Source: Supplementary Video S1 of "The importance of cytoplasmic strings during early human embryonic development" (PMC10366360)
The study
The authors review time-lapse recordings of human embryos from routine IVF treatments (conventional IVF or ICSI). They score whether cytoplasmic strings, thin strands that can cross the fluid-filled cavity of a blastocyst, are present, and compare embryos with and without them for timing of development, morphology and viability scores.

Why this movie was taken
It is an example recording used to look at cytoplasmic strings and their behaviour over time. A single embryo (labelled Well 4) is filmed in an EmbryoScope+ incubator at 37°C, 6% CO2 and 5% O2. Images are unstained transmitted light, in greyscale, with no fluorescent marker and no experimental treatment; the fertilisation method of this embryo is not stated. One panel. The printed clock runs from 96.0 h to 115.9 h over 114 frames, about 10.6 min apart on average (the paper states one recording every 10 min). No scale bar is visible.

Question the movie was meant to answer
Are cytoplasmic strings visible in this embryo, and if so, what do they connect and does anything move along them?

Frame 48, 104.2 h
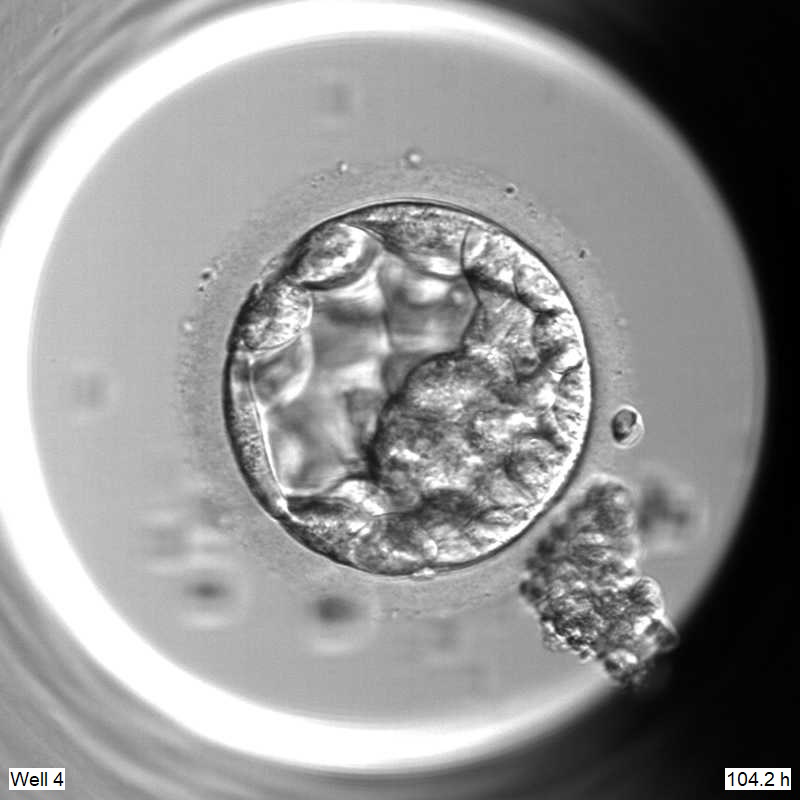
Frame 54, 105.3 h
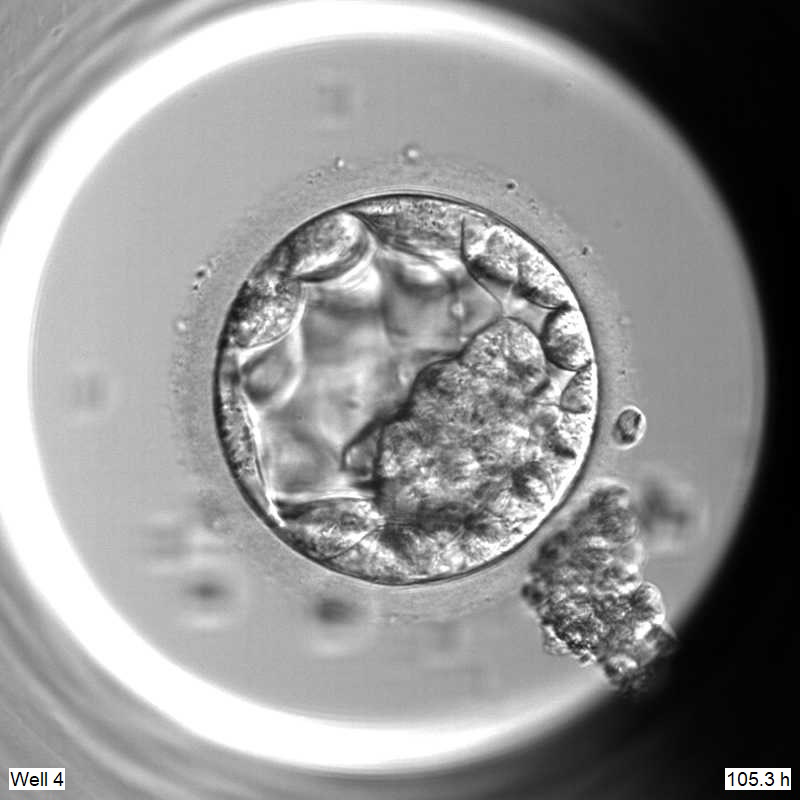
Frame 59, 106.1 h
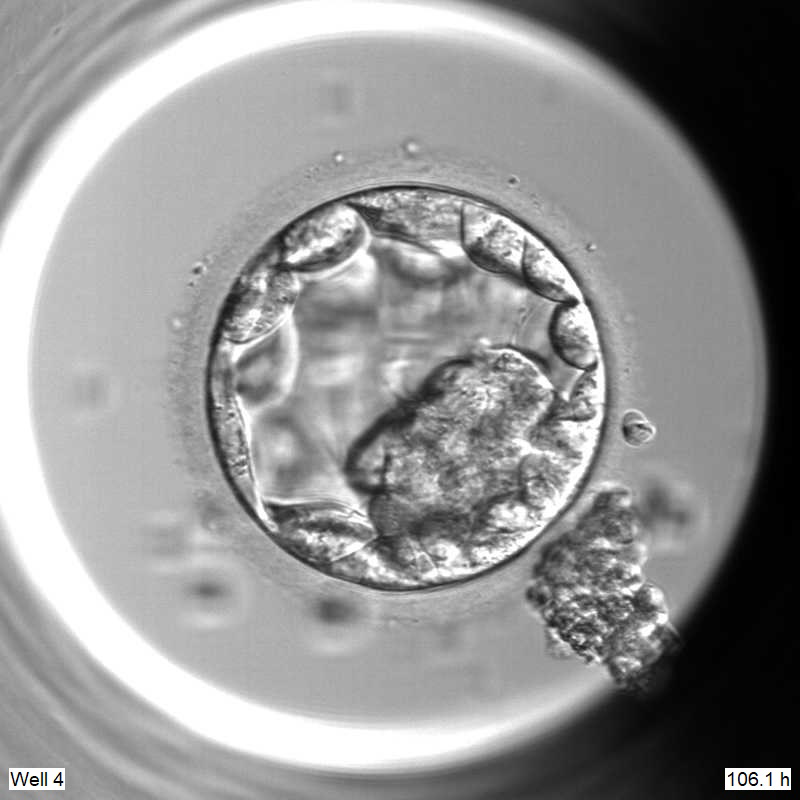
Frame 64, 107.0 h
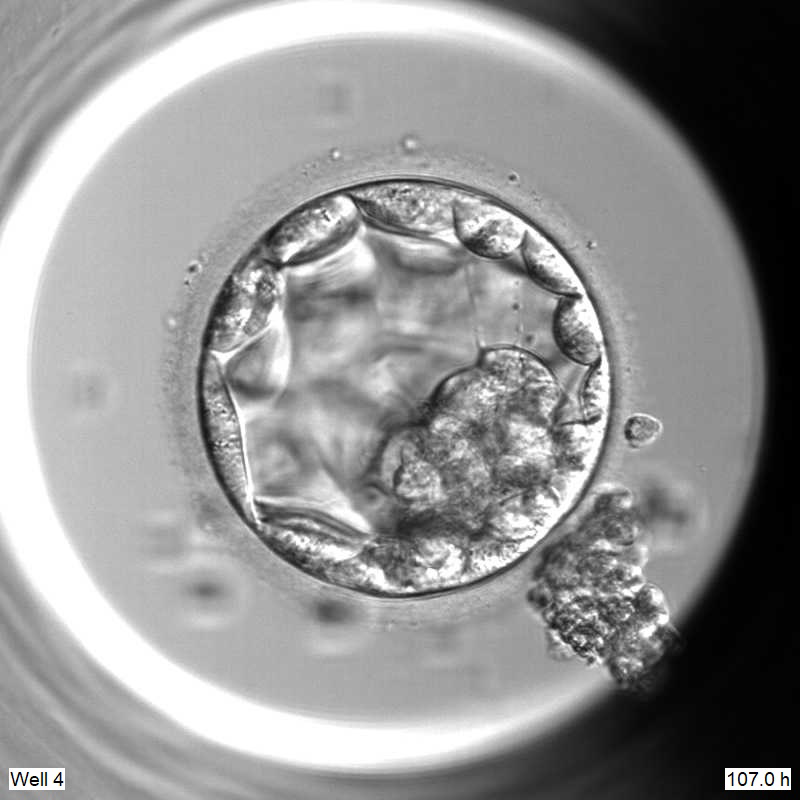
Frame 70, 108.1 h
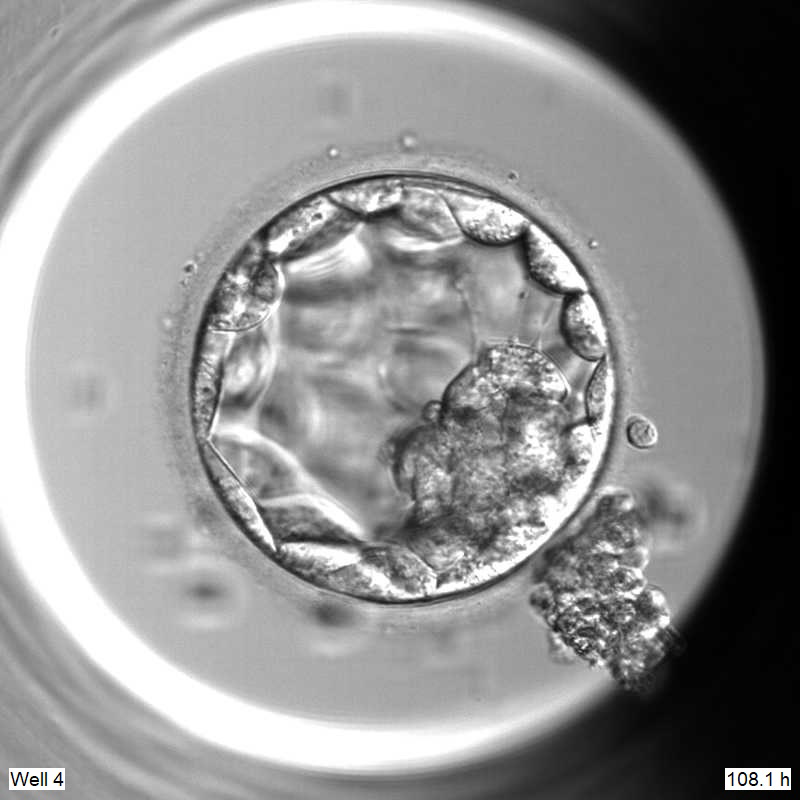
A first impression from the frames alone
Most strings may belong to one bridging cell or a few cells that were last to detach from the wall. Seen: a distinct cell links the mass and wall at about 103.9–104.9 h and rounds into the upper end of the mass by 105.3 h with branching strands still reaching the wall. Later strings converge on this same upper end, and none is convincing across the broad free face. A distinct crown cell with converging strands reappears at 111.5 h. Inference: string number and position may be set by which cells detach last, rather than by general outgrowth from the mass. Continuity of this cell across the movie is assumed.

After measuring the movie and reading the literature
Embryo strings begin as a cell's last attachment
In one human embryo, a cell bridging the inner cell clump and the outer wall pulls away and leaves thin threads that account for two of the three threads later seen at that spot, so one attachment explains some threads but not all.

The claim that most strings belong to one cell fails its own back-tracking test. Of the three crown strings, two lead back to the bridging contact and one does not. Ownership by mass or wall cannot be tested without labelled membranes, and there is one embryo, one focal plane and no other movie.

What is real is worth seeing. At about 104-105 h one cell spans the gap between inner mass and wall. Gaps open beneath the wall, the cell rounds into the top of the mass, and a Y-shaped strand still ties it to the wall (frames 51-54). Its node becomes a bead, its stem and arms a V, and by frames 62-64 the clear descendant is the beaded middle string; the right arm probably becomes the right string. Continuity across ten-minute gaps is inferred, and kymographs do not show a clean track at frames 55-56.

The left string appears apart from the bridge, and its foot later lies at the border with a neighbour. Webs at a separate contact on the right flank, and perhaps a blurred fan at the left tip, are further sites. The crown cells at 105 h and 111.5 h cannot be matched: by frames 93-98 the string-bearing cell has shifted left, and strings then end on the dome beside it.

A further check went against passive leftovers. At frames 80-83 the crown is pulled into corners at the three string feet and then to a point, while the fitted radius still rises slightly from 229 to 233 px. Only then does it fall to 210 px. Strings therefore widen back into a bridge before the partial collapse. I withdraw the reading that collapse made a fresh set. Whether the strings pull, or the cell spreads along them, is untested.

The apparent lack of strings on the free face is only partly tested. An injected string is visible there by eye and no in-focus equivalent is seen. The filter fails in frames 62-74, where real strings score below the free-face maximum in 5 of 6 frames, and works only at 101-102.

The general mechanism is already in the source paper: no growth across the cavity, early formation, elongation by blastulation. Its Figure 1 also shows two strings rising from cells at the apex of the mass. PMC9366165 suggests migrating trophectoderm instead. What remains new, as far as my reading and searches reach, is one contact followed into two of three strings. I put 75% on contact residues explaining some strings here, 40% on most, and 7% on a single owner.

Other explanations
1. Active outgrowth of filopodia. For: left string without a bridge precursor; short crown projections at 69-81; strings widening and the crown drawn up at 80-83 before any shrinkage. Against: no string is seen growing freely across the cavity, and the authors saw none either. About 0.25 as main origin, 0.4 for some strings.
2. Strings owned by wall (trophectoderm) cells. For: the arms of the Y run from wall-cell corners; PMC9366165 cites long filopodia from mural trophectoderm to inner-mass cells. Unlabelled images cannot decide. About 0.4; compatible with detachment.
3. Focus and geometry bias in the apparent restriction to the crown. For: the fan at the left tip; filter underpowered at 62-74. Against: injected in-focus strings are visible by eye; late powered null. About 0.5 that it contributes.
4. A fresh set of strings forms after the partial collapse. For: changed geometry and displaced string-bearing cell at 93-98. Against: strings are already present at 80-83 and lead into the bridge. About 0.35.

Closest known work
Nearest opened: PMC10366360 (source), which proposes early contacts elongated by blastulation. Left as new: one contact followed frame by frame into two of three crown strings, in one embryo.
PMC9366165 (opened, passages): counts strings in 1-2, 3-4 and at least 5 classes; suggests migration of polar to mural trophectoderm as cause; cites trophectoderm projections at the polar-mural junction onto inner-mass cells and mouse filopodia. Same: strings as a product of cells near the edge of the mass. Differs: no contact-to-string sequence in the passages read.
Ebner 2020 (strings and spontaneous collapse), Salas-Vidal 2004, Fierro-Gonzalez 2013, Ducibella 1975: known only through citations, not opened.
PMC6912163: keyword check only, no match.
Ten searches gave no paper, by title and opening, that back-tracks string feet; key papers are not openly available.

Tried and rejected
Texture segmentation with an angular ridge kymograph: contour leaks and background outlines swamp strings. Line filter with injected controls: underpowered at 62-74, informative only at 101-102 (larger version, a check, gave nothing). First circle fit poor where the rim is faint; refit used, but frames 54-55 and about 106 are bad fits. Possible early left-hand contact (28-38) not counted because it may be an out-of-focus cell border. Withdrawn from my first version: that the collapse itself remade the contact and reset the strings; the enlarged sequence shows strings widening and the crown rising first.

